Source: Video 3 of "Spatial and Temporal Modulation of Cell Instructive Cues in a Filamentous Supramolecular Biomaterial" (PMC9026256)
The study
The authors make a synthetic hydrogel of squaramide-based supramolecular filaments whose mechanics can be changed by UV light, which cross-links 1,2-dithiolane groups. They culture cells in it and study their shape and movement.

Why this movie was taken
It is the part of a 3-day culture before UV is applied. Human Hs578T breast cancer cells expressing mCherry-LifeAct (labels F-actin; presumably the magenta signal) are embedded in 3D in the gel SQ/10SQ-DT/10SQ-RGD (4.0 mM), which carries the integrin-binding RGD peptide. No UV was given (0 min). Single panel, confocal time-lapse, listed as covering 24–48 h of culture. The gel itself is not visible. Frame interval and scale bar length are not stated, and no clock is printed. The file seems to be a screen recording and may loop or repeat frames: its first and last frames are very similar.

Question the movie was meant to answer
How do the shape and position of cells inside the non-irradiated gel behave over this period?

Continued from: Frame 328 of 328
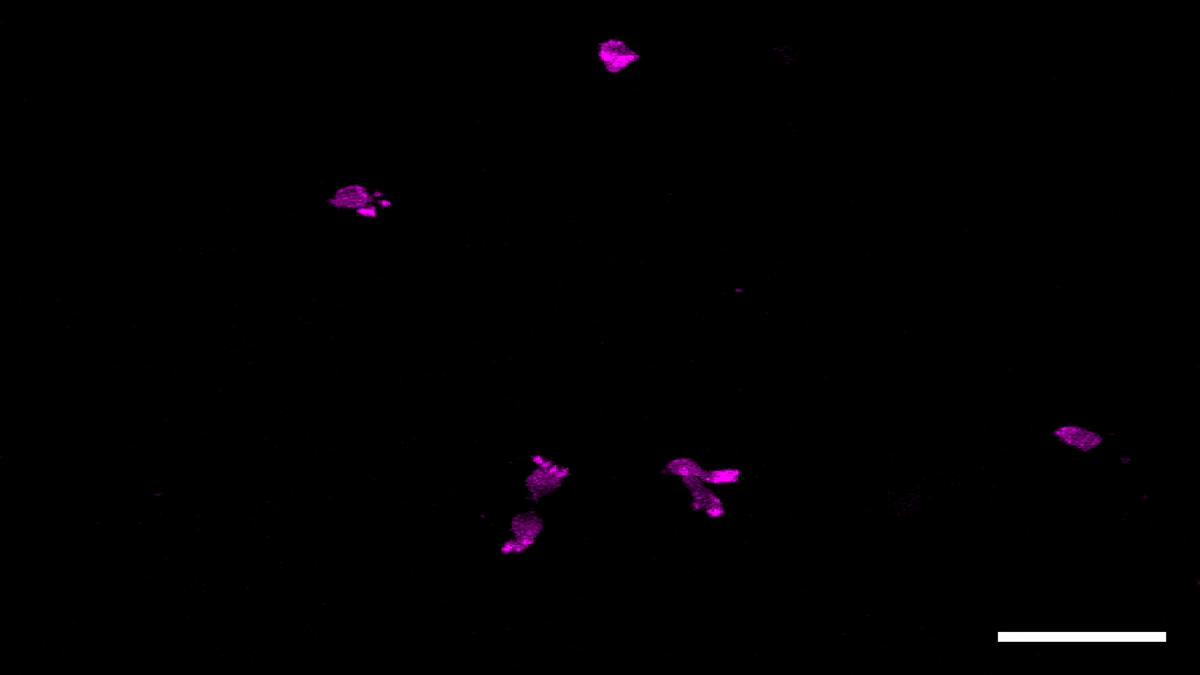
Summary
Hs578T cells in the unirradiated gel extend actin-rich processes, probably grip RGD through integrins, and pull or squeeze their bodies forward by actomyosin contraction. One pass holds about 262 distinct images (the opening one is held for 22 frames and many later ones repeat), so if it fills the listed 24 hours a step is at most about 5.5 minutes. The cells reshaped throughout, but most protrusions did not lead to travel. By frame 124 the trio had separated into two cells, and the neighbouring pair, which had overlapped, had come apart. From about frame 131 the pair's lower cell grew a long, actin-tipped leg; its body slowly drained into it, and by frame 326 the leg carried almost all of the cell's signal. The former V-shaped cell went back and forth between two sites about a cell width apart (frames 124–248), then ran several cell widths with a steadier front-rear axis (frames 252–299) before rounding up. The former dumbbell cell moved over two cell widths away (frames 76–98), stayed there, and was back near its origin by frame 283. The uppermost cell shuttled across the field edge. Frames 327–328 are almost certainly a repeat of the opening. No completed division was seen.

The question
In the non-irradiated gel, shape changes constantly while position changes intermittently. Cells alternate between rounded, budded, multi-legged and dumbbell forms. One of seven in-focus cells made a long net journey of about eight cell diameters; the pair shifted roughly two, and the other four finished within about half a diameter of their starting places, some after larger excursions. Frames 1, 124, 219, 283 and 326 show this best; frames 327–328 should be excluded. The movie answers the question partly: the qualitative behaviour is clear, but few cells are visible, movement in depth is missed, and interval and scale are unstated. Without a matched irradiated gel, it cannot show how UV cross-linking alters this behaviour.

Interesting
1. The former V-shaped cell occupied the same two sites repeatedly, each time to within about a tenth of its width (one at frames 139, 206 and 248; the other at 159–193 and 219–227), passing through a waist between them at least once. The gel may retain cavities, tracks or grip sites that cells reuse. Confidence is high for the return and low to moderate for the cause, from one cell. Fluorescent filaments or embedded beads would reveal lasting paths.

2. The pair's lower cell moved by filling a leg rather than by a jump. The leg's LifeAct signal rose almost fourfold (frames 147–326), while most other cells brightened by roughly a fifth to a third, and its body dwindled to an arch. In the paper's next recording of the same field, after UV, this rod comes away as a complete cell. The nucleus or a weak rear contraction may set the slow pace. Confidence is high for the transfer and low for the cause. Nuclear labelling, traction mapping and varying RGD density could separate these.

3. Lobes crossed narrow waists, often with F-actin denser at the rear (frames 243–294), and some fronts were F-actin-poor, unlike the actin-tipped legs. Cells may switch between pressure-driven and polymerisation-driven protrusion. Confidence is moderate for rear contraction and low for blebbing. Membrane and myosin reporters at second-scale intervals, with ROCK or Arp2/3 inhibition, would test this.

